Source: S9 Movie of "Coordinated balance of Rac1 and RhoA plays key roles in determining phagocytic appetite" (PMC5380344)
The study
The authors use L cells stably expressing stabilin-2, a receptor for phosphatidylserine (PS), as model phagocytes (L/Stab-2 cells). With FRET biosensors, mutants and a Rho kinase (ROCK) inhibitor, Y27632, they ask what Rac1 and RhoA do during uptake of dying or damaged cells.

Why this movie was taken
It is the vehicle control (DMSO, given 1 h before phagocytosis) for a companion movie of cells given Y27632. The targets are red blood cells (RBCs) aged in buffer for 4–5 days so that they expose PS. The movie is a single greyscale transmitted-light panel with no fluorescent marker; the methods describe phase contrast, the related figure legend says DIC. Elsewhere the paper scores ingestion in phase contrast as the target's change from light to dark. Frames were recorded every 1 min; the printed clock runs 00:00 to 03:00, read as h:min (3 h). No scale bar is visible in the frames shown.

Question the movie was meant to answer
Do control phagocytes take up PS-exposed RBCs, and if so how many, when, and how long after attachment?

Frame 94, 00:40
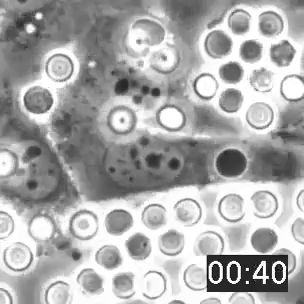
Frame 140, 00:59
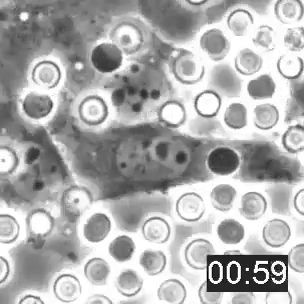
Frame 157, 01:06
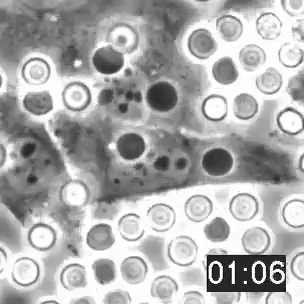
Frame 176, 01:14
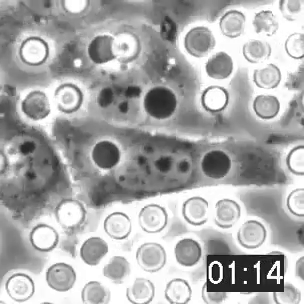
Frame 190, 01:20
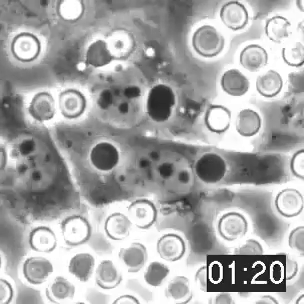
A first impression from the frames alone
Uptakes within one cell look spaced by about 26 min, as if each meal starts a refractory period. The scored switches in the central cell fall near 00:37, 01:03, 01:29, 02:18 and 02:45. The gaps are about 26, 26, 49 (close to twice that) and 27 min. The upper cell's switches (about 00:46, 01:01, 01:35, the covered one near 02:00, 02:26) give gaps of about 15, 34, 25 and 26 min. Neither cell finishes two uptakes within about 13 min, although several bright targets are usually held or touching. The rate also does not fall with load, so there is no sign of satiety. Inference: waiting time may depend on the phagocyte's own cycle (Rac1/RhoA reset, membrane or receptor recycling) as well as on each target. That would explain why holding time does not predict which target is eaten. With only about eight gaps, and some uncertain times, chance is a serious rival.

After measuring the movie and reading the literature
Evenly spaced meals, but no obligatory waiting period
Two control cells in this movie swallowed red cells 22 to 52 minutes apart, more evenly than chance alone would usually give, but two other cells filmed without inhibitor in the same paper each appear to swallow two within about one to three minutes, so a meal does not force every cell to wait.

The test this idea needs, gaps from many control cells with known bound targets, cannot be run on these files. What can be asked is whether the timings are right, and whether a cell without inhibitor ever eats twice in quick succession.

The central cell's times are right: RBCs turn dark at about 36, 63, 87.5, 139 and 165 min, and the paper plots the same five in Fig 4A. Two upper-cell times were wrong. The RBC scored at 46 min had turned grey at 37-39 min and was then hidden under a bright one; the covered one was taken at 116-117 min. Corrected upper gaps are 22.5, 34, 22 and 29 min, more regular than the reader thought.

In both scorable S9 cells, 8 of 8 on-frame gaps are at least 22 min, with CV 0.33. Random events would be this even with P of about 0.002, which counts against my reading. But the test was suggested by the data, the cells are neighbours, and their first two uptakes nearly coincide. A sixth dark body enters from the top edge at 165 min; if the upper cell ate it after 157 min, that gap is only 11.5-19.5 min.

Close pairs do occur elsewhere. In Fig 3A one RBC changes at 0 min and its touching neighbour is grey at +1 and dark by +2 to +3, both ringed by actin in one cell. In S8 two RBCs on different sides of one nucleus darken 0.7-2.1 min apart. So 2 of 4 inhibitor-free cells with timeable uptakes break the proposed floor. Each has a limit: the Fig 3A pair share a site, and the S8 cell is cut by the frame. Together they contradict an obligatory whole-cell wait of 13-26 min; they do not show how often close pairs happen.

A softer or local pacing remains possible. In the one Y27632 cell, plotted gaps run from 2 to 34 min with CV 0.85, but that cell also eats about 2.7 times faster. Rac1/RhoA reset, receptor recycling and target supply are all untested here. The paper's own account is a RhoA/ROCK delay at each cup.

The nearest known result is zebrafish microglia engulfing one neuron at a time, limited by the centrosome (PMC9674339); Drosophila macrophages are described as unrestrained (PMC7612538).

Seen: the event times, their evenness in two cells, and close pairs in two others. Not shown: any refractory period or its cause.

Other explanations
1. Obligatory whole-cell refractory period of 13-26 min (about 4%). For: 8 of 8 on-frame S9 gaps. Against: Fig 3A and S8 pairs, the possible off-frame sixth uptake.
2. Soft or local pacing, e.g. one cup zone at a time, loosened by ROCK inhibition (about 14%). For: S9 evenness; Fig 3A's pair share a site; Fig 4A Y27632 gaps 2-34 min, mean 10.9, CV 0.85, as random events would give. Against: one treated cell at about 2.7-fold higher rate; S8's two targets are at separate sites.
3. Shared outside timing such as RBC drift or medium movement (about 7%). For: first two uptakes nearly coincide in both cells. Against: later ones do not (139 v 145.5; 116.5 has no partner).
4. Scoring artefact: true of '00:46', but correcting it makes the upper cell more regular, so it does not create the pattern.

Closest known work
PMC5380344 (source, opened): same cell and the central event times already plotted; gaps not analysed.
PMC9674339 (opened, passages), the nearest: zebrafish microglia engulf one apoptotic neuron at a time although surrounded by many; centrosome movement is rate-limiting, and two centrosomes allow simultaneous uptake. Same: sequential uptake despite available targets. Differs: branched professional phagocyte in vivo, centrosome rather than Rac1/RhoA reset.
PMC7612538 (opened, passages): Drosophila macrophages take successive corpses before acidifying earlier ones; uptake described as unrestrained.
Left as new: only the evenness of eight gaps in two fibroblast-derived cells, not established as a rule.

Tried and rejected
Repeated or missing frames: 2 min lost, too short to matter. Reader's '00:46' and 'near 02:00': moved to 38 and 116.5 min. Randomness simulations with and without the initial lag and with a sixth event: came out against pure chance, so I do not claim Poisson timing is shown. Lattice near 26 min: nominally significant in one cell of four gaps, period chosen afterwards, not relied on. Adding the two close pairs to the S9 gaps raises CV to 0.60 (2 of 10 under 13 min), but the pairs were selected, so this is illustration only. S7: not testable. All disc intensities use hand-placed centres; half-dark times in S8 were tested with 1-px jitter.

